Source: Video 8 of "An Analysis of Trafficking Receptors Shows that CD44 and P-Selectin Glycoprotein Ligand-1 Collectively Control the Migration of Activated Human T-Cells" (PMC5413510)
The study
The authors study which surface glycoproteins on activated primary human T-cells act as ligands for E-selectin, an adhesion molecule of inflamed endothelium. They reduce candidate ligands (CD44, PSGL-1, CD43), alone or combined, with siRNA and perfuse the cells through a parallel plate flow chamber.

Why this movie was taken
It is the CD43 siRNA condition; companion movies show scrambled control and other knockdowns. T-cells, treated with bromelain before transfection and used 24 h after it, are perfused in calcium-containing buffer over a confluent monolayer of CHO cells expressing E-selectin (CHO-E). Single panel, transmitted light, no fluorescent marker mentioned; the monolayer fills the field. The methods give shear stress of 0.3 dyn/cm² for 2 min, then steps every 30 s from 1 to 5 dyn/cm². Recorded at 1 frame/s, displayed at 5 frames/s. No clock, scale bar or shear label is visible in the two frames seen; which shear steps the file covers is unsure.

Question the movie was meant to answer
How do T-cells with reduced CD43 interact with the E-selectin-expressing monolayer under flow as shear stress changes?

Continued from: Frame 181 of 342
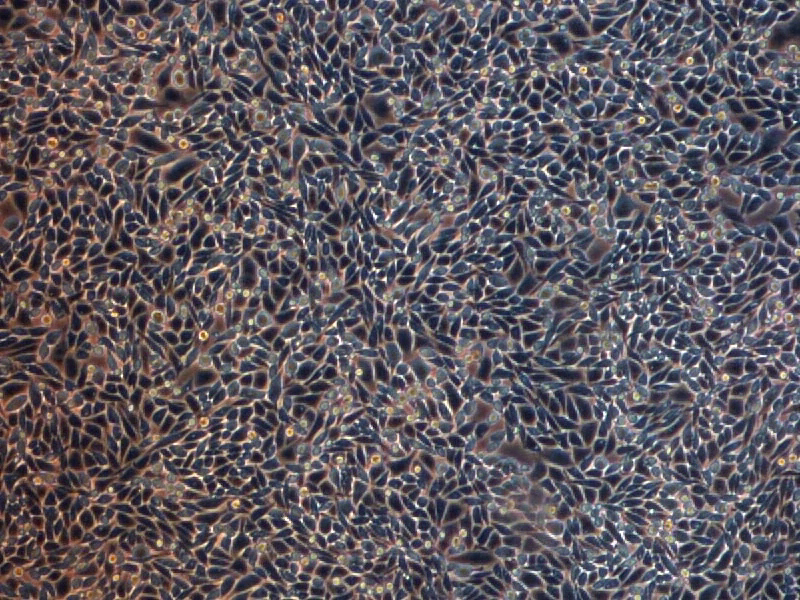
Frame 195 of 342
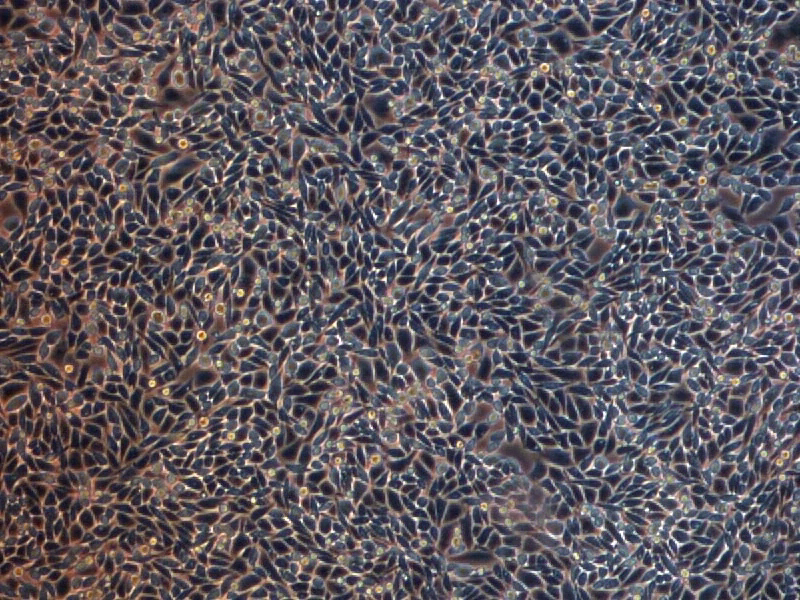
T-cells are still being caught and braked on E-selectin, and rolling holds steady near 0.65 µm/s on average if cells are 10 µm wide. That is below the peak of the last acceleration but well above the pace at the start of the stream, so shear is probably still raised and the bonds have adjusted to it. Two newcomers lie close together by mid-interval. The one seen first slides about half a diameter and almost stops, while its neighbour creeps about one diameter over the next several seconds. A third arrival drifts only about half a diameter.

Established bright rollers advance one to two diameters in 14 s, roughly 1–1.5 µm/s. One shortens its steps toward the end, probably as it recruits bonds. Another does the same but is gone within the last 5 s, so slowing does not guarantee lasting hold.

In other selectin systems, added tethers at higher force can keep rolling speed fairly level, which would suit this steady pace. With CD43 targeted, the remaining ligands, probably PSGL-1, CD44 or residual CD43, still suffice for capture and slow rolling.

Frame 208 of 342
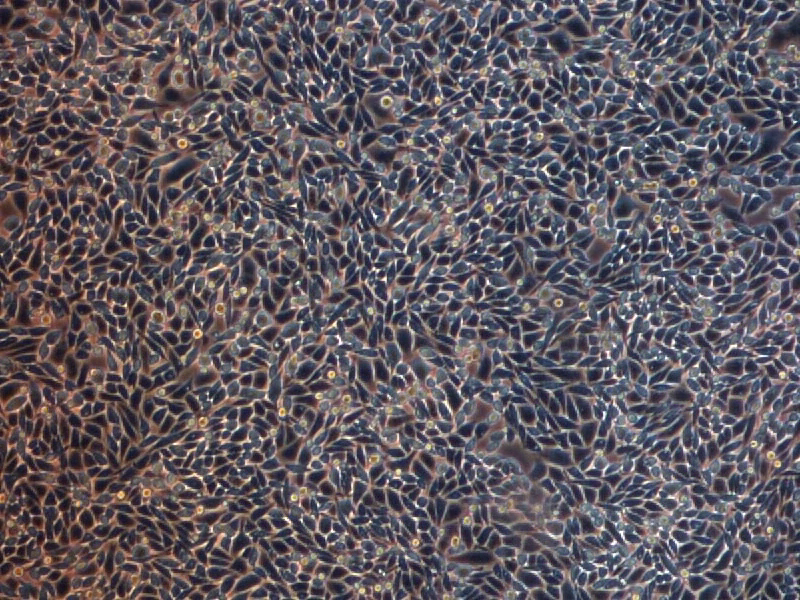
A third shared acceleration loads the T-cells' E-selectin bonds from about 198 to 201 s. The average over followed cells goes from about 0.7 to 1 µm/s if cells are 10 µm wide, about 60% of those followed through it speed up, and almost none stay nearly still on both sides of it. Coming about 30 s after the last rise, it fits another shear step. Streaking cells fall to one or two per frame by the end, because free cells now move too fast to show, or because the supply is ending.

Weak holds fail under the load. In a loose mid-field group, one newcomer slides about half a diameter in 2 s, then roughly a full diameter in the next 2 s, and is gone within a further 3 s, as expected if bonds break faster than they are replaced. Its two bright neighbours, which had barely moved, also leave, and a nearby pair empties its spots.

Just beside them another bright cell creeps only about half a diameter in 13 s, and a cell arriving by about 9 s barely shifts over the last 4 s. Survivors probably carry more bonds, perhaps from unequal PSGL-1, CD44 or residual CD43.

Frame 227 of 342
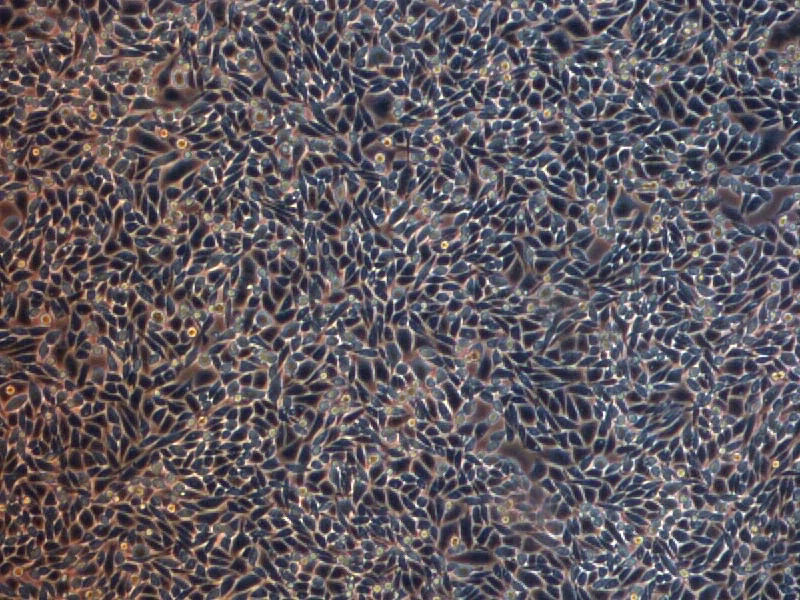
T-cell turnover on E-selectin is brisk at the new, faster pace, but holds and losses nearly balance. Followed cells average about 0.9 µm/s if they are 10 µm wide, and the number rolling or held changes little, so the last acceleration has not stripped the surface. One bright cell creeps only about half a diameter in 19 s. A newcomer seen within the first 3 s slides roughly one more diameter over 16 s, about 0.6 µm/s, so it probably engaged several bonds early.

Weaker holds fail beside them. A large bright cell is gone within 3 s, and another slides just over a diameter in 6 s and then leaves its spot. Several bright cells in mid-field have also cleared, although a new pair appears near the large cell's former position.

Suspended cells have almost stopped showing as streaks, so many newcomers are probably T-cells already rolling in from upstream, with less capture from free flow. The remaining ligands, probably PSGL-1, CD44 or residual CD43, can thus re-tether and brake CD43-targeted cells under what is probably higher shear.

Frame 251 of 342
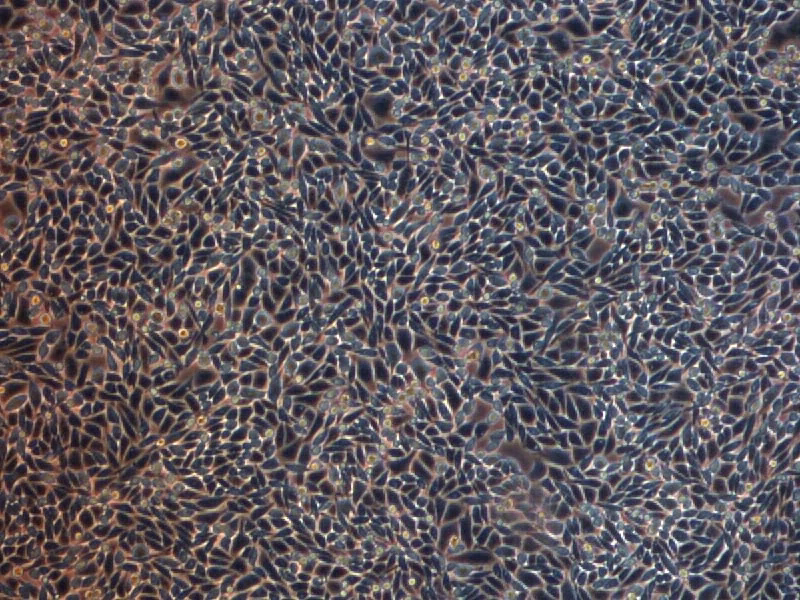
The T-cells' E-selectin bonds hold rolling at a plateau: followed cells average about 0.9 µm/s if they are 10 µm wide throughout, and their number barely changes. One newcomer, probably the same cell throughout, travels about four to five diameters in 8 s, roughly 5–6 µm/s. It then brakes to about 1 µm/s over the next 12 s, as expected when additional tethers share the load.

Two established bright cells creep only about one diameter each in 24 s, probably with many bonds engaged; another, which never shifts, may be firmly held. Its bright neighbour leaves within 4 s, and a mid-field pair also leaves its spots. A loose downstream group gathers by mid-interval and clears about 4 s later, so many tethers remain brief.

If the earlier accelerations were 30 s shear steps, another should have come near 229 s, yet no shared rise is visible then. Either the steps are not what they seem, or the remaining ligands, probably PSGL-1, CD44 or residual CD43, add bonds fast enough to offset the force, as selectins can in other systems.

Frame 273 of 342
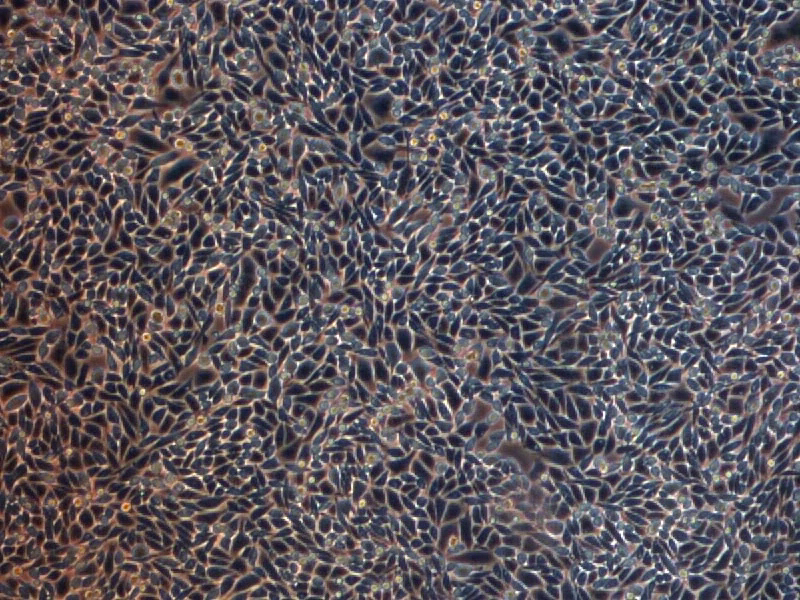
T-cells begin to thin slowly on the CHO-E layer, as more bonds fail than are replaced; those that remain still average about 0.9 µm/s if cells are 10 µm wide. The number rolling or held falls by roughly a tenth. One long-held slow creeper shows the failing hold best: it advances less than one diameter in about 11 s, then nearly three in the next 11 s, going from about 0.7 to 3 µm/s. Its speed stays up instead of rebounding after a slip, so it is probably carrying its load on fewer bonds. Another creeper upstream of it drifts about a diameter in 7 s and is then gone.

Yet one mid-field newcomer, seen by 11 s, barely moves afterwards, and another creeps about half a diameter in its last 7 s. Several cells never shift.

A slight, brief rise in average speed near 258 s falls where a further 30 s shear step would be expected, but it is too small to be sure of. CD43-targeted cells still roll, probably through PSGL-1, CD44 or residual CD43.

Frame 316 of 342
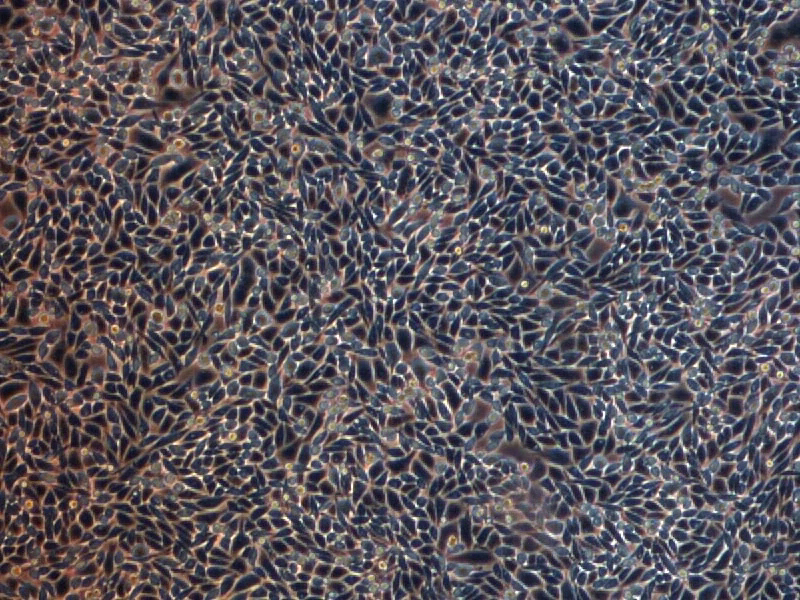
The T-cells' E-selectin bonds still brake most cells to about 1 µm/s or less, while the population thins by roughly a further sixth. Followed cells average about 0.8 to 0.9 µm/s for most of the interval, assuming they are 10 µm wide, so the slow loss is not a general release. One long-held cell creeps about two diameters in the first 29 s and another one and a half in the last 14 s, roughly 0.8 rising to 1.2 µm/s. A newcomer, in place by 14 s, slows steadily from about 1.3 to 0.4 µm/s, as expected if it adds bonds faster than it loses them.

Two other newcomers brake but then move faster near the end: one hardly shifts for about 14 s before slipping a diameter in 7 s. A slight shared rise in speed in the last 2 or 3 s suggests more force, but chance bond loss could explain either cell. Elsewhere a mid-field pair has left its spots, so many tethers remain brief.

Few suspended cells pass now, so losses are replaced mainly by cells rolling in. CD43-targeted T-cells thus still roll this late, probably through PSGL-1, CD44 or residual CD43.

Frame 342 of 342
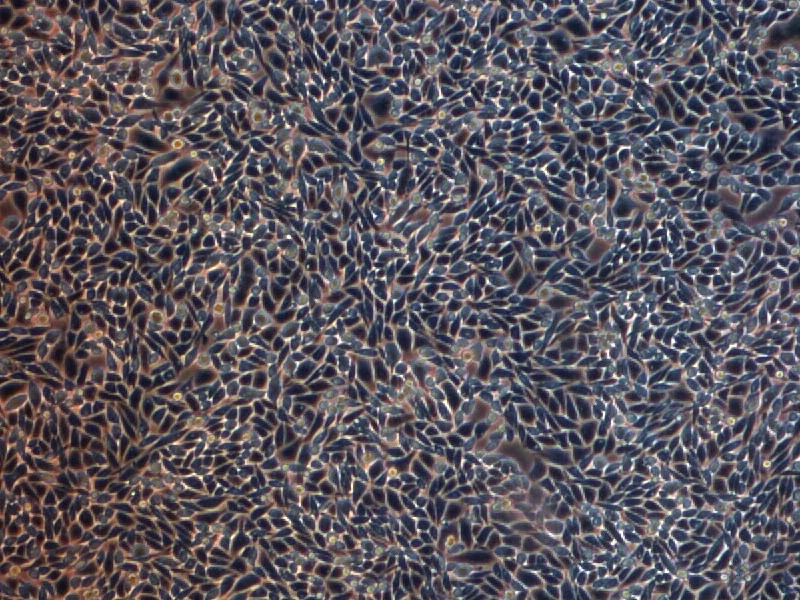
T-cells briefly roll faster together and then slow together, so the force on their E-selectin bonds probably changes twice before the recording ends. To about 321 s, some 70% of followed cells speed up, averaging from about 0.9 to 1.4 µm/s if they are 10 µm wide. From about 322 s the average over all rollers falls to about 0.7 µm/s and stays there. The field brightens at the same moment, which suits a change in the chamber, most likely reduced flow; the scrambled-control movie slows at a similar delay after streaming starts.

Single cells fit this. One bright cell advances about one and a half diameters in 9 s but barely more than half a diameter in the last 17 s, roughly 1.5 slowing to 0.3 µm/s, from lower load, added bonds or both. A newcomer in place by 9 s creeps only about one diameter thereafter. Another, probably one cell throughout, covers over three diameters in 4 s, nearly stops for 5 s, then lies about three farther downstream, as if its tethers failed together and re-formed.

Many T-cells have left, but there is no general release. CD43-targeted cells keep rolling to the end, probably through PSGL-1, CD44 or residual CD43.

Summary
The CHO cells present E-selectin, and flow carries activated T-cells over them. Short-lived bonds between E-selectin and sLeX-type glycans capture T-cells, and rolling follows when bonds broken at the rear are replaced ahead. After a few seconds of residual movement the chamber is nearly still until 35 s. At 36 s T-cells suddenly stream across, 20 to 30 per frame, too fast to be bonded. E-selectin catches a minority, and slowed or held cells build up until about 140 to 160 s, averaging only about 0.4 µm/s (assuming 10 µm cells). Rolling then speeds up across the field near 140, 170 and 199 s, to about 0.65, 0.8 and 1 µm/s, with partial re-braking after the first two. Streaking cells fade by about 205 s. Rolling stays near 0.9 µm/s until about 314 s, while rolling or held cells fall by about a third between 200 and 315 s. A brief acceleration near 317 s is followed by a shared slowdown at 322 s. The CHO sheet stays essentially in place, so the motion belongs to the T-cells.

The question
Largely answered. T-cells given CD43 siRNA tether, brake and roll, and the shared accelerations about 30 s apart show that they respond to rising shear by rolling faster, with few mass losses. No shear value is written, but the scrambled, PSGL-1 and triple-knockdown movies speed up about 120 and 150 s after their streams start. That matches 0.3 dyn/cm² for 2 min and then steps, and implies that some 17 s of perfusion is missing here before 36 s. By that timing, 1, 2 and 3 dyn/cm² begin near 140, 170 and 199 s; 4 and 5 would begin near 229 and 258 s but show little or no change in speed. Compared in the same way, the scrambled control also peaks at about 150 slowed cells, rolls at about 0.4–0.5 µm/s at low shear and about 0.8 µm/s after the third step, and loses about half its cells later. The PSGL-1 knockdown peaks near 100 cells and the triple near 75–90, the triple rolling faster. In these single fields, CD43 reduction alone therefore shows no clear loss of capture or rolling. Knockdown level and replicates are not visible; the working ligands are probably PSGL-1, CD44 or residual CD43.

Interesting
1. Rolling speed rises with the first three steps and then stays level for nearly 2 min, although the protocol would raise shear twice more. Cells may add bonds under force, or the weakest may leave so that only strong rollers are averaged. I am fairly sure of the plateau, not of its cause. Test by tracking the same cells with recorded shear and varied E-selectin density.

2. Neighbouring T-cells range from near-arrest to several µm/s or release (frames 181, 208, 342), and many pause and lurch (120, 145). They may differ in ligand amount, glycosylation or knockdown, or meet uneven E-selectin. The spread is fairly certain, its cause is not. Test with cells labelled for CD43 and sLeX over fluorescent E-selectin, at higher frame rate.

3. A few bright round cells barely move for minutes. One shifts only about half to one diameter in the direction of flow between frames 1 and 342, so it withstands every step. Dense selectin bonding could do this, or integrins binding hamster or matrix ligands; it could also be a rounded CHO cell. Test with labelled T-cells, integrin blockade, EDTA and CHO cells without E-selectin.

